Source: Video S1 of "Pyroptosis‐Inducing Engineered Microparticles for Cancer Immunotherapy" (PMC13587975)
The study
The authors screen small molecules on mouse Lewis lung carcinoma (LLC) cells, study how geldanamycin (GA) affects these cells and the proteins caspase-3 and gasdermin E (GSDME), and then load GA into particles made from irradiated tumour cells.

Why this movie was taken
It is the live-imaging part of the description of GA-treated cells. LLC cells were plated in a confocal dish. Medium containing GA was added, followed at once by propidium iodide (PI, 1 µg/mL), a dye that labels cells with compromised membranes. Imaging began immediately after drug addition, at 37°C and 5% CO2, with a 20× objective. The methods mention PI and bright field only; the frames show green and blue-violet signals on black, and the paper does not say what each colour is, so which one is PI is unsure. Single panel, 97 frames. The GA dose for this movie, frame interval, total duration and scale are not given; no clock or scale bar is visible.

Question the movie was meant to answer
How do LLC cells respond over time to GA, and do their shape and dye signals change?

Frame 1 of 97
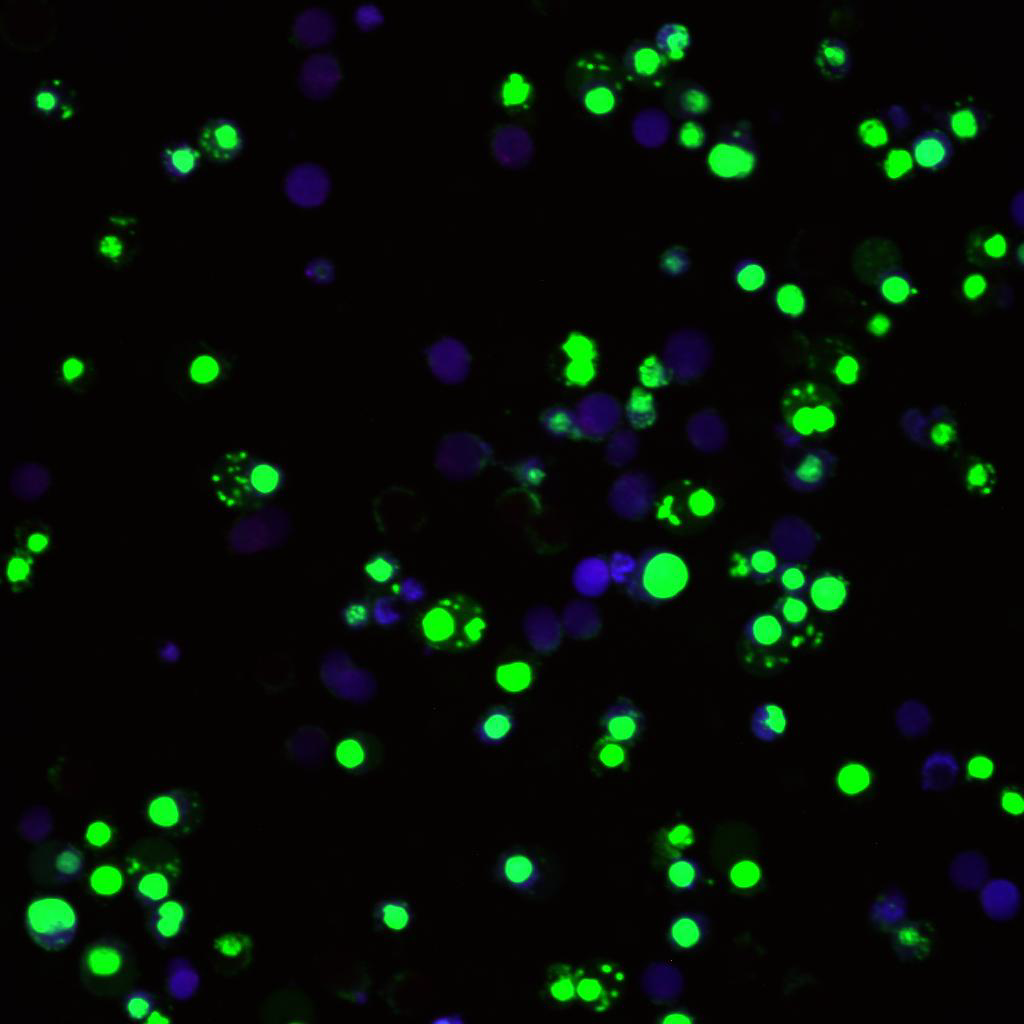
These are Lewis lung carcinoma cells, mouse tumour cells that normally attach, spread and keep propidium iodide (PI) out with an intact plasma membrane. Geldanamycin blocks HSP90, the chaperone that stabilises many kinases and survival proteins. In other cells, HSP90 inhibition can activate caspase-3, which dismantles the cell by apoptosis or, where GSDME is abundant, cleaves it into a fragment that makes the membrane balloon and leak [PMC5216131]. The movie asks how shape and dye signals change; it does not report caspase-3 or GSDME directly.

The population is already mixed and mostly rounded. Many cells hold an intense, compact body, sometimes lobed or paired, and several also have scattered bright granules within a wider, faint cell outline. That pattern would fit dye bound to condensed or fragmented nuclei in permeable cells, if this signal is PI, but vesicles or another dye could also produce it. Other cells carry only a weaker, diffuse signal filling the cell body, so they probably differ in membrane state or dye uptake. A few more show only as faint, cell-sized outlines with a patchy, granular rim. They may be emptied cells, but they could equally be closed cells that carry little of either dye.

If imaging truly began at drug addition, much of this staining is probably damage from before treatment or from handling, so only later changes can be linked to geldanamycin, and without an untreated control only tentatively.

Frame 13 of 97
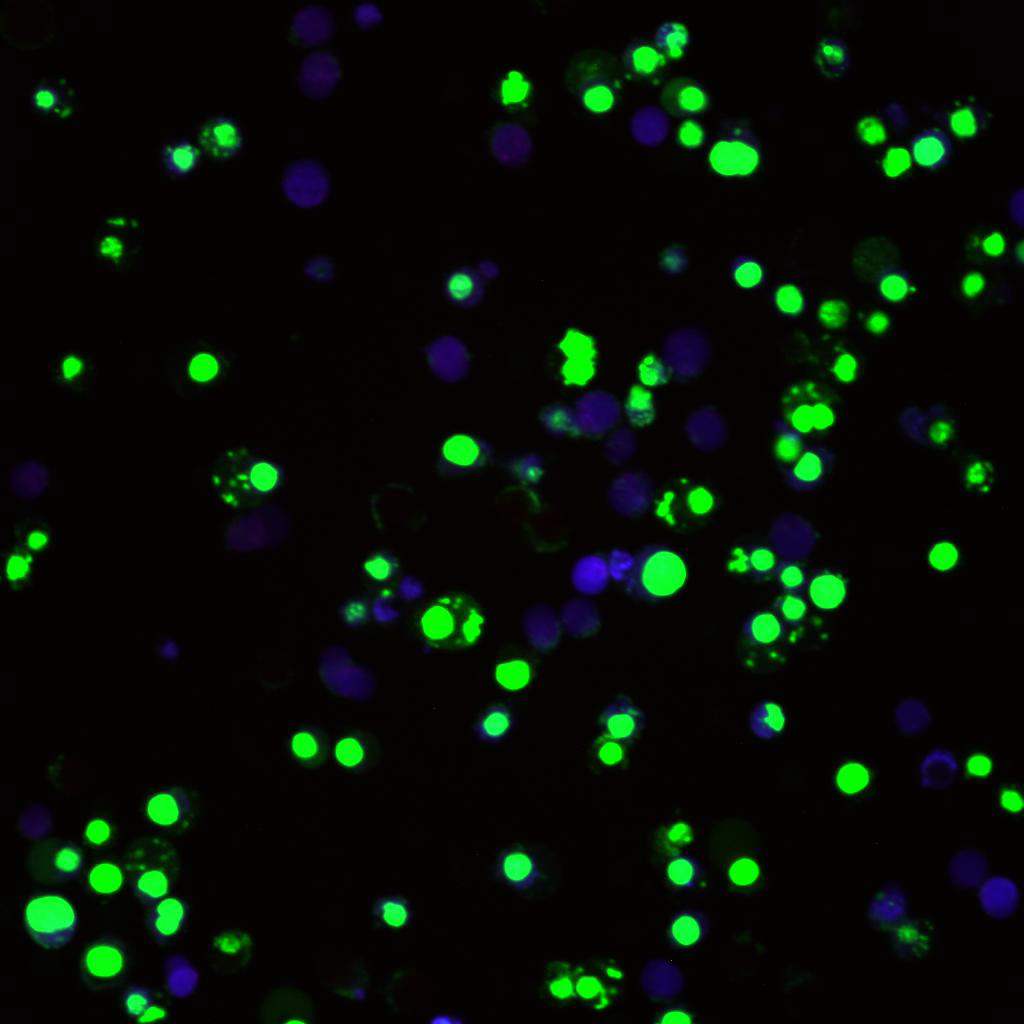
Individual cells are losing their membrane barrier one at a time while most neighbours stay unchanged; at least four gain a stained nucleus. Two of them began with only the weak, diffuse signal. In one, a faint nucleus-sized signal at frame 5 is intense by frame 7, and in the other it emerges at frame 11 and is intense by frame 13. The second cell loses about a third of its diffuse signal between frames 10 and 11, shrinks, and has a hazy cloud beside it for that one frame. Soluble contents therefore probably escape through a large opening as dye enters. This is how PI would behave on entering a leaky cell and binding nucleic acids, which strengthens the case that the compact signal is PI.

Two others stain in place at and just above the right-hand cluster, one over frames 4 to 9 and one from frame 12, although neither carried much diffuse signal. A cell that looks dark is therefore not necessarily already dead.

The new nuclei in the diffuse cells are smooth and whole, so the compact bodies noted earlier need not be condensed or fragmented. Two other bright bodies sharpen and settle over frames 2 to 4, so they have probably come into focus rather than newly failed. Cells bright from the start mostly persist.

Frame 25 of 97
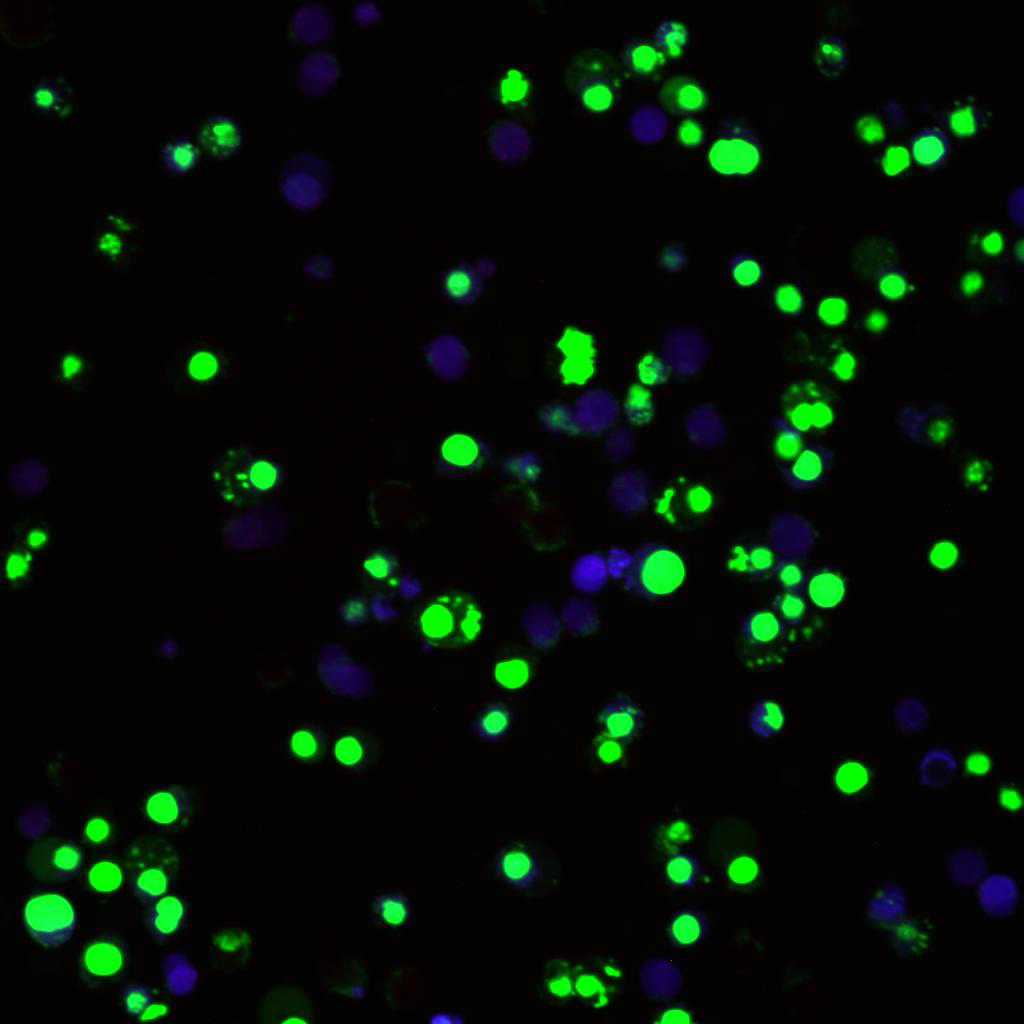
No further cell clearly begins to fail in this interval, so membrane failure is intermittent rather than steady. The nucleus above the right-hand cluster that was patchy and dim at frame 13 fills to a smooth, intense body by about frame 17 and then holds, as expected if PI is entering and binding nucleic acids until the signal levels off.

A diffusely stained cell near the upper left is swelling with its membrane still largely closed. A paler margin widens steadily from about frame 15, and by frame 25 the outline covers about a fifth more area than at frame 13, with a denser, nucleus-sized zone inside and no intense nuclear signal. Its total diffuse signal falls by only about 7%, so the dimming is mostly dilution by incoming water rather than loss of contents. In pyroptotic macrophages, swelling likewise precedes entry of DNA dyes, because the first pores pass ions but not the dye [PMC6294780]; other kinds of ion imbalance could do the same. The denser zone also means the diffuse signal is not purely cytoplasmic, so the dye assignments remain uncertain.

In several already stained cells, the bright granules rearrange while the neighbouring compact body stays put. They are therefore mobile, fitting vesicles or loose fragments, though passive drift could move them too.

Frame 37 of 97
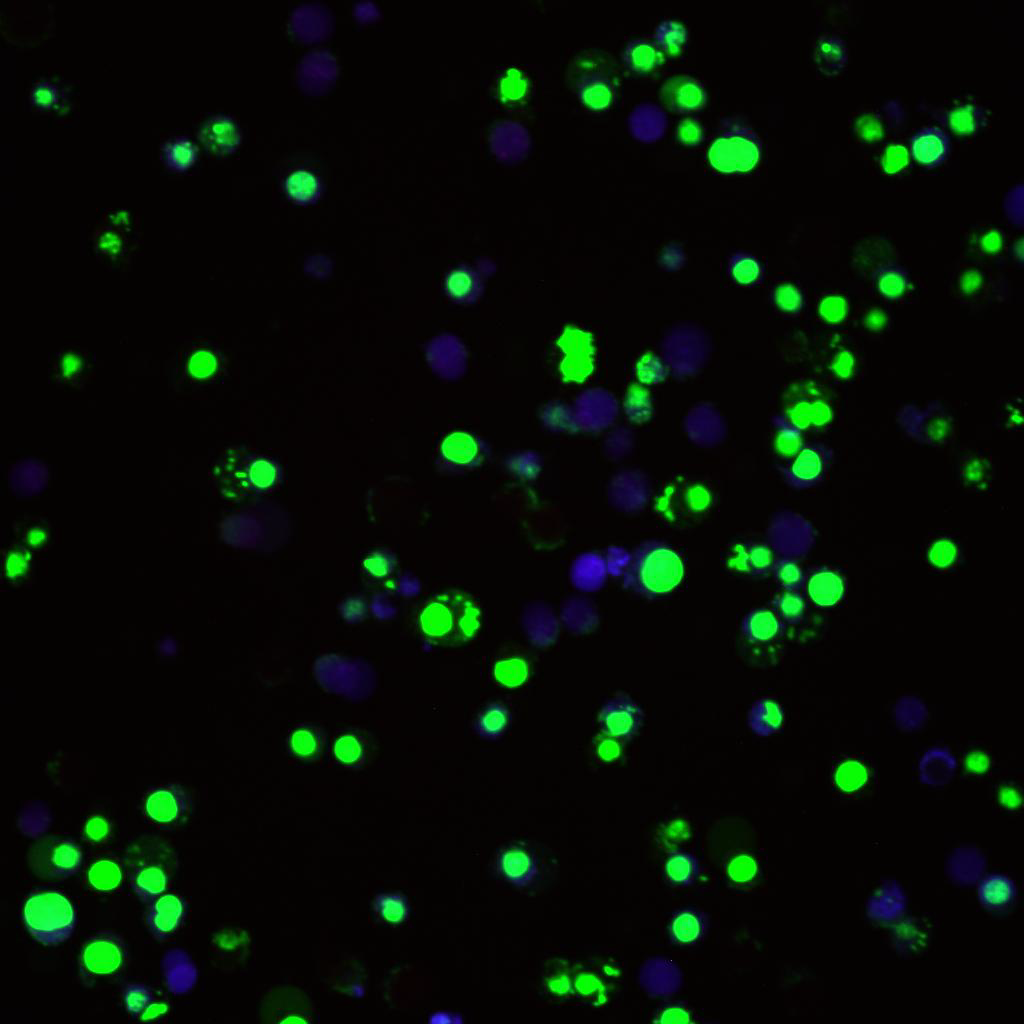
The swollen, diffusely stained cell from the last note has now lost its barrier, in two steps. It goes on swelling until about frame 34, when its outline covers over 40% more area than at the start, and its nucleus begins to take on the putative PI signal around frames 29 to 31. Between frames 34 and 36 it abruptly loses about a third of its remaining diffuse signal, the wide body fades almost away, and the nucleus becomes intense. A small leak probably let dye in slowly while water accumulated, and the stretched membrane then gave way. The nucleus remains round and unfragmented, which fits a lytic death but doesn't identify GSDME pores.

A second cell, in the pair near the lower right, keeps its diffuse signal and size until frame 34, then loses a fifth of that signal in a single frame, and its nucleus is intense by frames 36 to 37. It shows no swelling beforehand, so the route or rate of leakage varies between cells.

Another diffuse cell, beside a granule-bearing neighbour left of centre, had a pale margin from the start. That margin is now widening, by about 15% in total outline since frame 25, which is possibly the same early stage. Most others are unchanged.

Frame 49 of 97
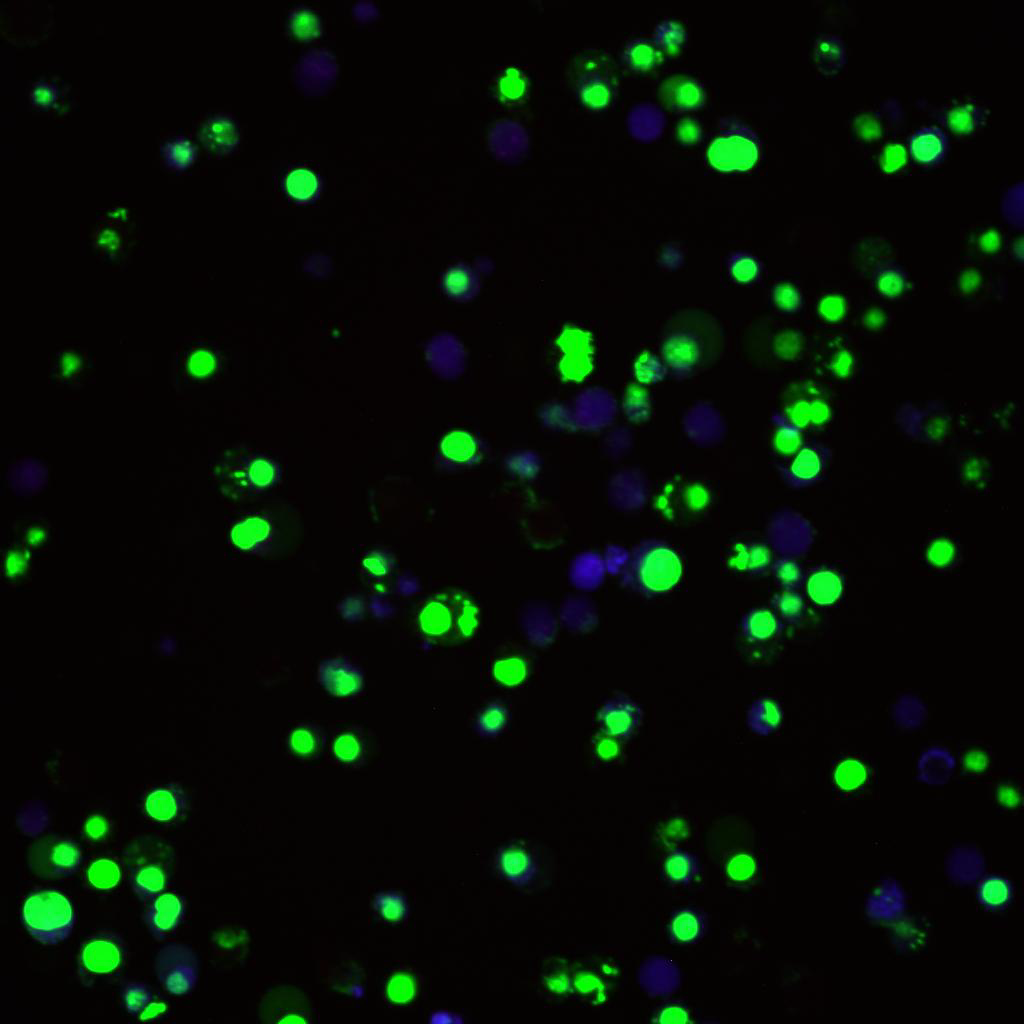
Membrane failure is more frequent: at least seven cells gain the putative PI signal in this interval, against about two in the last one. Four also failed in the opening frames, so this is a fluctuation in a small sample rather than clear evidence of geldanamycin stress building up.

Some cells swell first. The pale-margined cell beside the granule-bearing neighbour was indeed failing: its two-lobed nucleus goes from faint at frame 39 to intense by 41, beside a wide, weakly stained body. A diffuse cell right of the lobed central body starts to widen at about frame 39, shows nuclear signal from frame 43, and keeps ballooning to 49 while the nucleus fills, so water and dye enter together. Its pale balloon also carries weak signal, perhaps PI on cytoplasmic RNA. This ballooning fits lytic swelling, by GSDME pores or another route.

Others burst without swelling. One cell below and left of centre is unchanged until frame 47. At frame 48 it has suddenly shrunk, with a hazy cloud of its diffuse signal beside it; by 49 over 40% of that signal has gone and the nucleus is bright. The cloud is seen in that frame only, as expected of soluble contents spilling out and diffusing away. A cell near the top edge collapses similarly at frame 41, losing half its diffuse signal in one frame.

Near the bottom, a faint outline with a granular rim gains an intense nucleus over frames 39 to 40. Such outlines can therefore be cells that still kept the dye out.

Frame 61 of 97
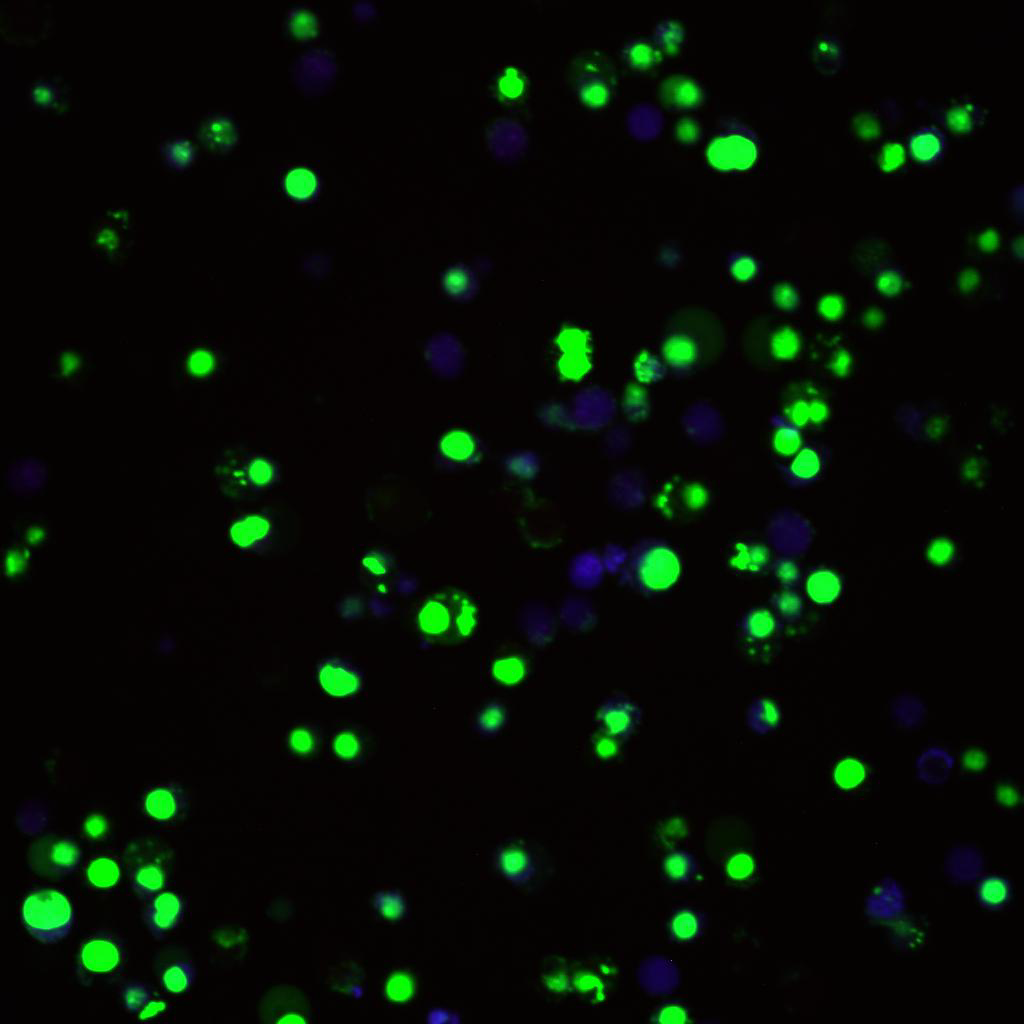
Membrane failure pauses: this interval shows leaky cells finishing their staining, with no clear new failure, so the earlier burst did not keep accelerating. The ballooned cell right of the lobed central body goes from a patchy nucleus to a smoothly filled one. A second ballooned cell farther right, whose nucleus was already about half filled at frame 49, completes by about frame 57. This one had shown no clear diffuse signal earlier and filled over more than ten frames, so dye entered it slowly. Both pale balloons keep their size after the nuclei fill. Swelling has therefore stopped, probably because water and ions equilibrate once the membrane is leaky.

Near the lower left, a swollen diffuse cell loses its body signal as its nucleus becomes intense, again linking loss of contents to entry of the putative PI. The cell below and left of centre that burst at frame 48 fills from patchy to a lobed nucleus by frame 51. The wide body beside the earlier two-lobed nucleus fades by about half while the balloons of the two cells on the right hold their signal, so it is probably losing residual contents rather than bleaching.

Many diffuse cells remain unconverted, so the population's response is still uneven. The nuclei that filled show no later fragmentation, and the images still don't separate GSDME pores from other lytic routes.

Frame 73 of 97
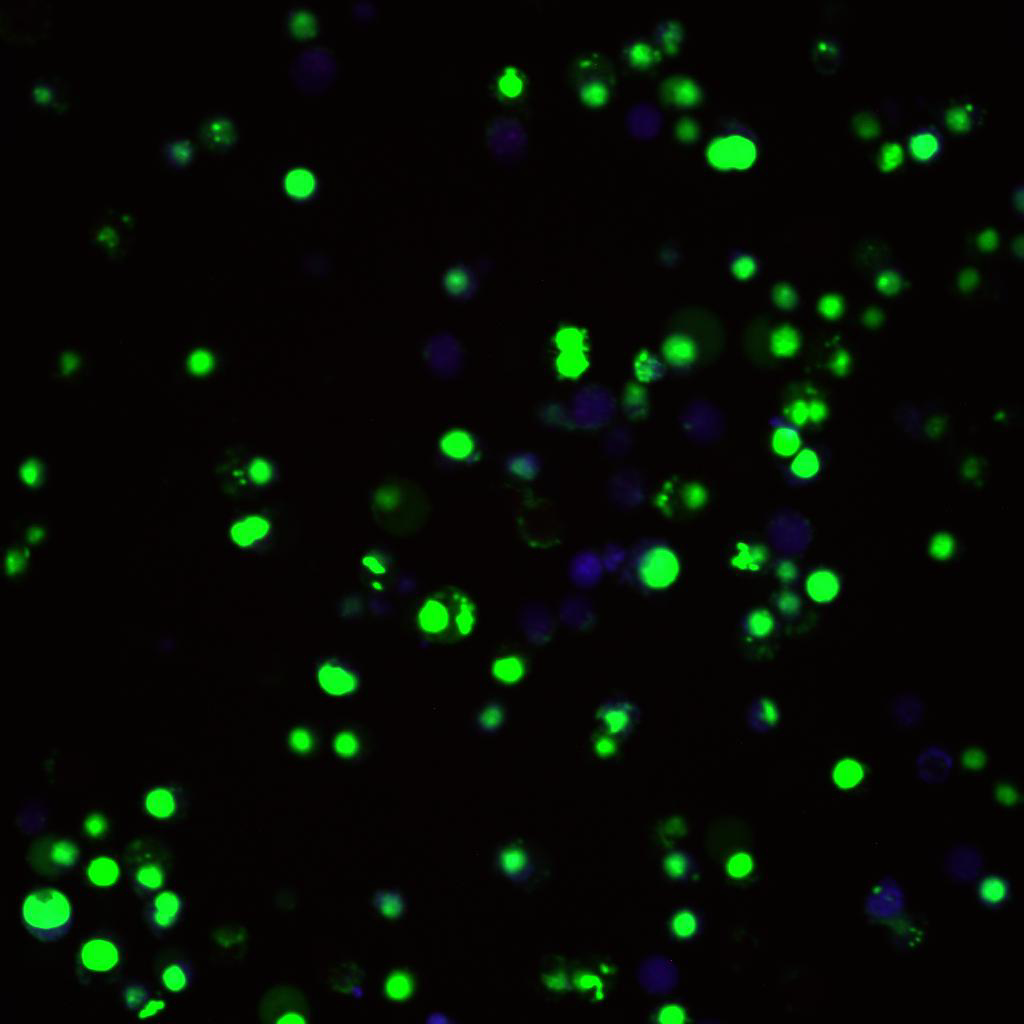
Membrane failure stays infrequent, and two cells show how differently it can proceed. The diffusely stained cell near the left edge collapses abruptly: between frames 64 and 65 it loses over half its diffuse signal and its diffuse area halves, and its nucleus carries strong putative PI signal by frame 67. No balloon precedes this, so the membrane probably ruptures in one step.

Left of centre, a cell that began as only a faint, granule-edged outline fills slowly. A barely visible signal spreads through its now wide body around frame 61, a brighter zone at one side, probably the nucleus, is clear by 65, and that zone is still less than half as bright at 73 as a fully filled nucleus. Such slow filling suggests a small or late-opening leak. This outline was therefore not an emptied remnant; it still held material the dye could bind. Much of its swelling probably came before strong staining, but a balloon without dye would be hard to see, so its start is uncertain.

The granule-dotted rim nearby stays unfilled, and it could be a ghost or another cell that still keeps the dye out.

Most remaining diffuse cells have not converted, and the earlier balloons hold their size.

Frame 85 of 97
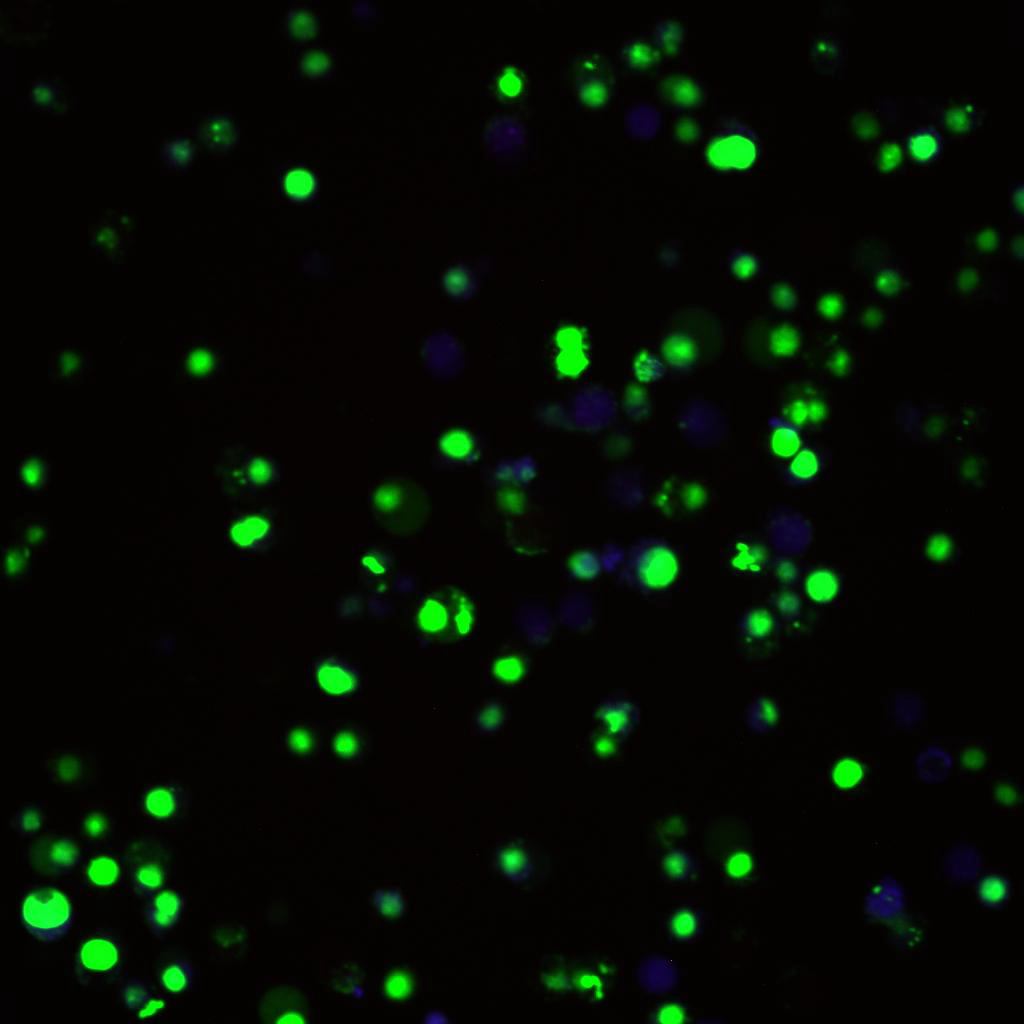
Membrane failure has picked up again: at least six cells gain the putative PI signal, so the earlier slowing was only a lull. Some of these are sudden ruptures. The diffuse cell at the upper left is unchanged at frame 74; at 75 it has lost about two-thirds of its diffuse signal and shrunk to about half its area, and a stained nucleus follows over the next few frames. The brighter diffuse cell left of the large stained cell near the centre has a cloud of its diffuse signal beside it at frame 78, best read as spilled soluble contents. Its nucleus starts filling at 79, yet it keeps over half the diffuse signal at 85, so some of that label is retained inside. Two more cells convert near the lower left, one diffuse and one previously a faint outline with a granular edge, and a faint diffuse one right of centre is only beginning.

The slowly filling, swollen cell left of centre now has a distinct nucleus inside an almost unchanged balloon, confirming that it was still leaking.

Above the granule-dotted rim, a compact cell splits into lobes from about frame 75, probably by blebbing or fragmentation. Just beneath it a second stained body emerges from frame 76 with a pale, faint balloon beside it. It lies where another faint outline adjoined the rim at the start, so it is probably that cell's own nucleus. Lytic and apoptotic-like changes may coexist.

